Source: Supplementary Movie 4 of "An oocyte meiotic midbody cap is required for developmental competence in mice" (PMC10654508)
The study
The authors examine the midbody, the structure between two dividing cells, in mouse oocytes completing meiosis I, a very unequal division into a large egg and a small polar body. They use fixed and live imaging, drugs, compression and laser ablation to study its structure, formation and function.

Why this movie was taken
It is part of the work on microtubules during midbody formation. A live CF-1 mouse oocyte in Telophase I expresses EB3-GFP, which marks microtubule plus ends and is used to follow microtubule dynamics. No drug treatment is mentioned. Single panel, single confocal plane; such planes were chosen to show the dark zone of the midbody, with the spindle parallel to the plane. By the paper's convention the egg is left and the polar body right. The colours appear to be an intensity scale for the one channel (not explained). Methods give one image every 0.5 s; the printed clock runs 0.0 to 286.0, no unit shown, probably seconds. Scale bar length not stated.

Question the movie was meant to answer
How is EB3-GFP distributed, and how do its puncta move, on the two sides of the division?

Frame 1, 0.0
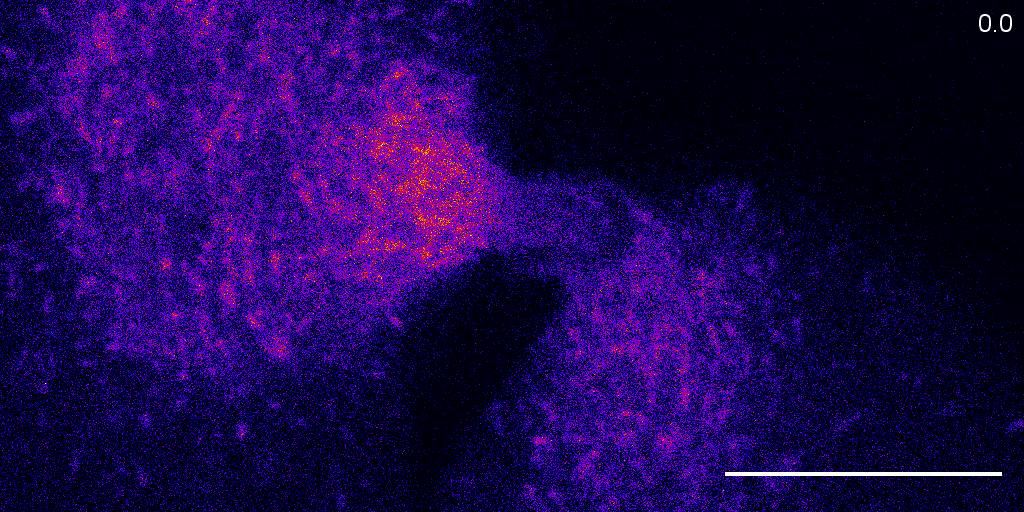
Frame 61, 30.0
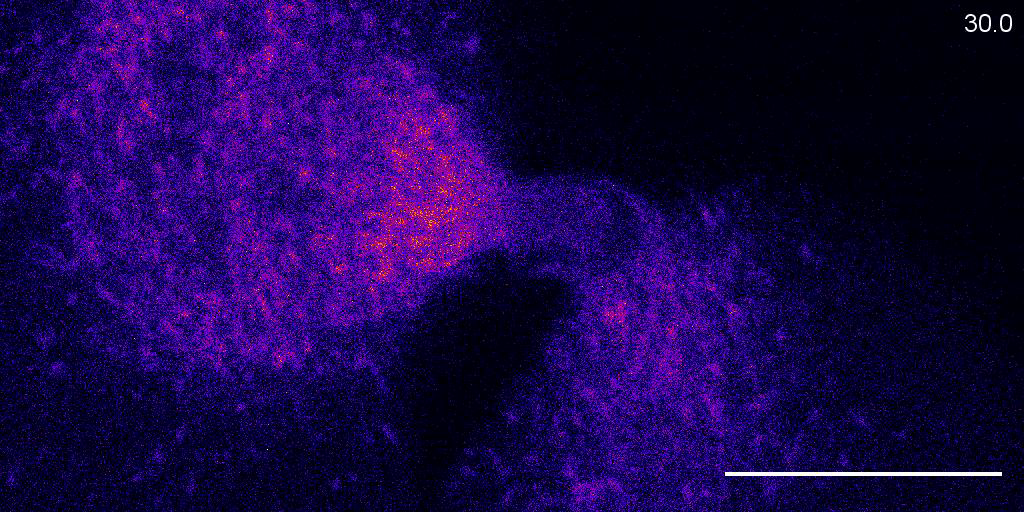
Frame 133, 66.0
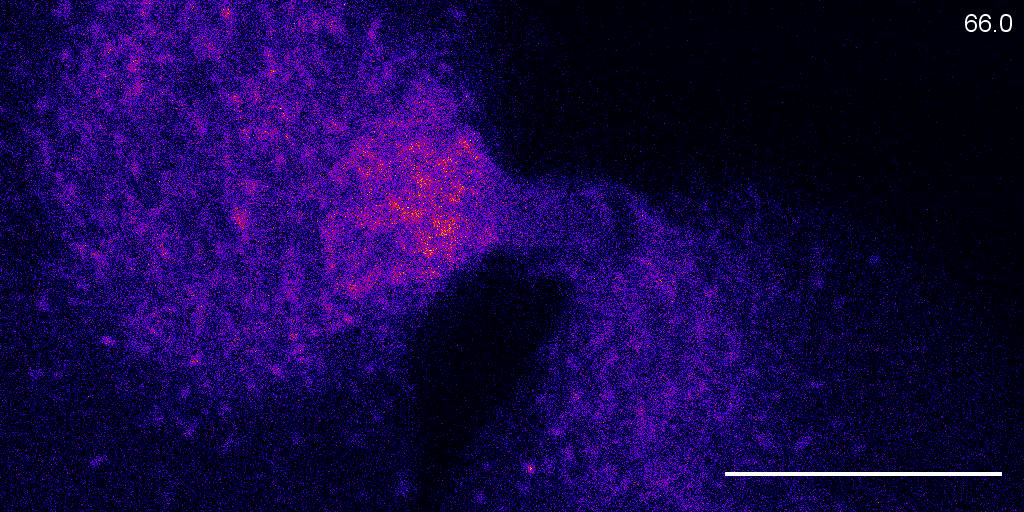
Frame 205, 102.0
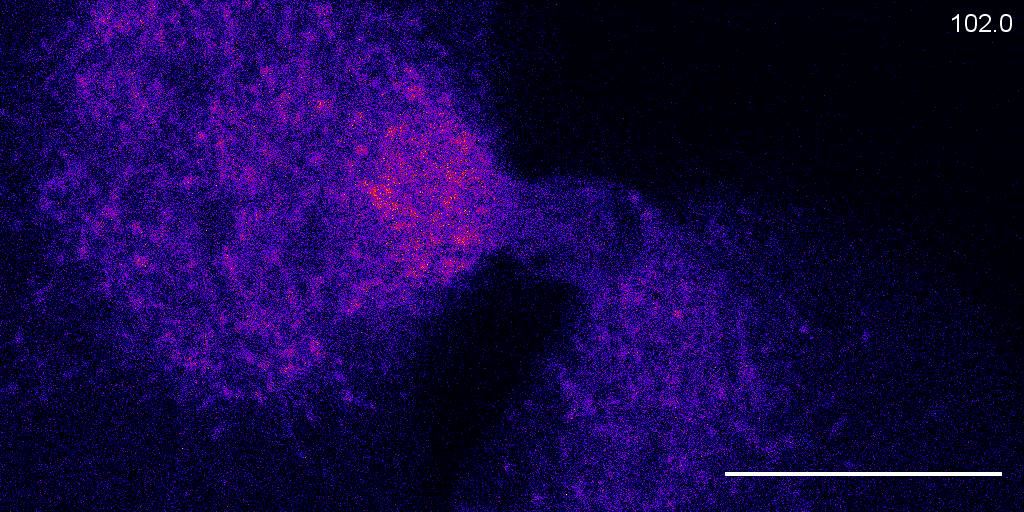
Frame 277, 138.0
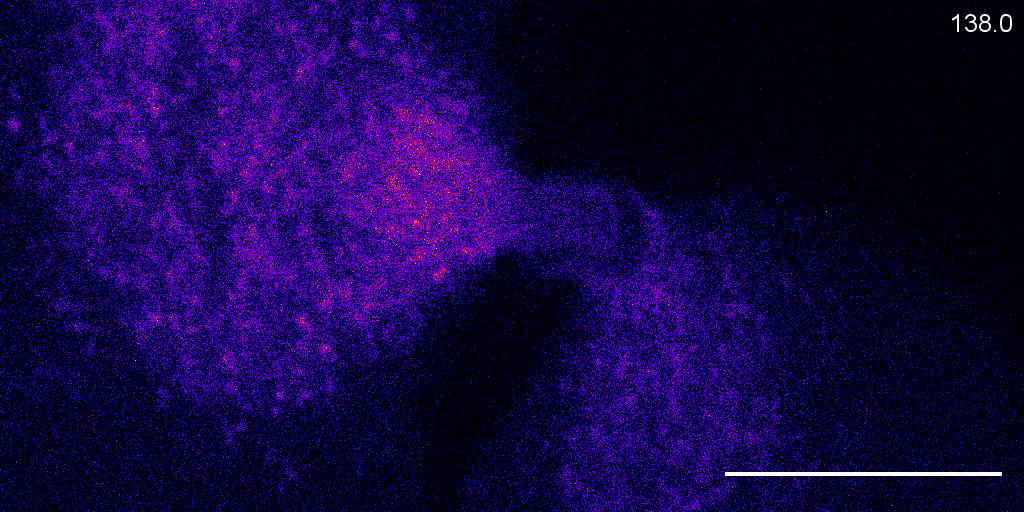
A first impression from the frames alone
Growing ends run up to a fixed boundary at the neck mouth, and no comets can be followed beyond it. Seen: the dense zone ends in a sharp drop in EB3 at the neck mouth in every sampled frame. The neck beyond it is even and dimmer all the way to the dark arc. Measured in the notes: 95% of 380 comets in the dense zone run toward this mouth, yet none can be followed in the neck, although the similarly bright polar body gives traceable comets. Inference: plus ends may stop, undergo catastrophe or lose EB3 at the mouth, well before the dark zone. The neck would then be filled mainly with stable microtubules, lattice-bound EB3 or soluble EB3. Alternatively, ends still grow there but are too crowded to separate. A fixed stopping boundary distant from the midbody core would be a different organisation from growth continuing into the overlap.

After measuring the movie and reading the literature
Microtubule growth signals fade entering the division neck
In one dividing mouse egg, the moving spots that mark growing microtubule ends stream towards the bridge to the polar body but fade out at its entrance, and almost no onward movement can be detected along the bridge, although the method would have seen it at about a fifth of the usual brightness.

This rests on one oocyte. No second EB3 movie, tubulin channel or second growth marker was available, so cause and generality are untested.

The egg-side half-spindle narrows into a bridge, and EB3 comets stream along it. Does growth continue through the bridge to the midbody core?

The observation holds. A kymograph shows crowded outward tracks up to the neck mouth, then little beyond noise until polar-body comets appear. Mean EB3 falls from 74 to 26 over about 20-25 half-pixels, in 7 of 7 time windows, keeping 66-72 half-pixels from the dark arc. Comets slow from 1.0 to 0.6 half-pixels per frame as they fade. Outward signal dominates the egg zone in 10 of 10 time blocks on each of three paths, but the proximal neck in only 6, 3 and 0 of 10.

The absence is meaningful. The equally dim polar body gives clear comets. Egg comets added to the neck at 20% amplitude are recovered; 10% is marginal. A tracker finds 105 displaced tracks in egg, 66 in polar body, 11 in neck, none in shuffled neck and 105 in neck with injected comets. Crowding is unlikely because it would add fluctuation.

Evidence against complete silence: those 11 tracks, and a weak egg-ward signal along the upper neck, about 16% of egg amplitude. It may be edge jitter or sparse growth from the other side.

The mechanism is inferred. Fixed images show tubulin reaching the dark zone on the egg side, with PRC1 and MKLP2 starting before it. The simplest reading is that ends arrest, shrink or slow in the compact bundle. EB3 leaving ends that still grow is possible; EB1-family loss from late spindles is known in yeast. Neck microtubule stability was not measured.

The paper describes egg-side comets directed towards the midbody. Its Fig. 3e shows rightward tracks ending at the mouth with few, short tracks in the neck; text and review do not comment. The nearest opened paper found EB1 missing from microtubule-containing central spindle in fixed rat cells. This is a new case of a known kind.

What may be new is asymmetry: the quiet stretch is 62-74 half-pixels on the egg side and 7-18 on the polar-body side, on 3 of 3 paths and in 10 of 10 blocks on each at a 20% rule; its size varies with the rule. More oocytes, with tubulin and PRC1, would decide it.

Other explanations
1. Crowding (ends still grow but are unresolved). FOR: the EB3 zone narrows from >100 to about 40 hp. AGAINST: superposed comets add variance, yet neck mean is about 0.35 of the egg's and moving variance about 0.01. That needs about 12 times as many comets each about 3% as bright, i.e. EB3 loss rather than crowding (inference; not simulated). Likelihood 0.08.
2. EB3 leaves ends that keep growing. FOR: in fission yeast, Mal3 (EB1) leaves the late anaphase spindle while Alp7 still marks ends (PMC9018073). AGAINST: speed falls too, which suggests a growth change. Untested. Likelihood 0.2.
3. Detection failure (dim, noise, compression). AGAINST: PB at equal brightness is trackable and injected comets are recovered. Limit: injection was after decoding, so compression is tested only by the PB. Likelihood 0.04.
4. Out-of-plane neck. FOR: one plane. AGAINST: dark zone and neck edges are sharp, and the plane was chosen for this. Untested directly. Likelihood 0.06.
5. Severing or depolymerisation at the neck by katanin p60 or KIF2A. FOR: katanin marks EB1-poor central spindle in rat cells (PMC3841192); KIF2A is at the mouse oocyte midbody in telophase I (PMC5171826). Untested; counted within the 0.6.
6. Very slow growth in the neck: no ridge at 0.1-0.6 hp/frame, but sparse slow ends could be missed. Counted within the 0.6.
7. Low egg-ward growth of ends coming from the PB side into the neck. FOR: inward signal on the upper path and 6 of 11 neck tracks inward; Fig. 3e shows some pink (leftward) tracks there. AGAINST: membrane or dark-arc jitter could give it; about 16% amplitude at most. Not mutually exclusive with the above. Likelihood of real growth 0.25.

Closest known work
Nearest, PMC3841192 (opened): fixed rat 3Y1 cells; EB1 is absent from part of the central spindle at telophase and of the midbody although microtubules are there; the authors conclude plus ends there do not polymerise and link this to katanin p60. Same: a growth-marker-poor zone with microtubules. Left as new: a live, tracked case in a mouse oocyte with measured detection limits, and a much longer quiet stretch on the egg side than on the polar-body side (1 oocyte).
PMC8500333 (opened): live EB1 in RPE1; growth slows to a minimum at late anaphase/telophase; overlaps compact to about 1.7 um; comet locations are plotted (Fig. S4E, not viewed, so a comet-poor midzone there cannot be ruled out).
PMC9018073 (opened passages): fission yeast; microtubules stable from pole to midzone, dynamic distal ends, rescue at midzone edges, Mal3 loss late. The dynamic ends lie inside the midzone, nearly the opposite.
PMC5171826 (opened passages): KIF2A at the mouse oocyte midbody in telophase I; no EB3.
PMC6616649 (abstract opening only): PRC1/KIF4A set overlap length in vitro.
No oocyte paper on EB3 comets ending at the neck was found in the searches.

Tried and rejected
Rejected: crowding (mean against moving variance); brightness or noise failure (matched-brightness PB, injections); slow comets (no ridge); 'sharp' drop (graded over 20-25 hp). Also rejected: a fully empty neck. The tracker keeps 11 displaced tracks against 0 shuffled, rows near the neck edges show inward signal (rows 2-9: in 0.78, out 0.16), and the upper path shows inward 0.92 at s 130-148. Edge or dark-arc jitter may explain this, but I did not prove it. A first-half outward ridge at s 112-130 lost significance after flicker correction over the whole movie; neck out+in is higher in the first three blocks (0.97, 0.81, 1.24) than in the later seven (0.10-0.71), so weak early passage is not excluded. A non-exchanging EB3 pool in the neck is not supported: neck dims less (26 to 22) than egg (74 to 49) or PB (37 to 20), but offset and drift make this weak. My earlier estimate that the PB signal returns at 20-40 hp is replaced by the measured values in a check.

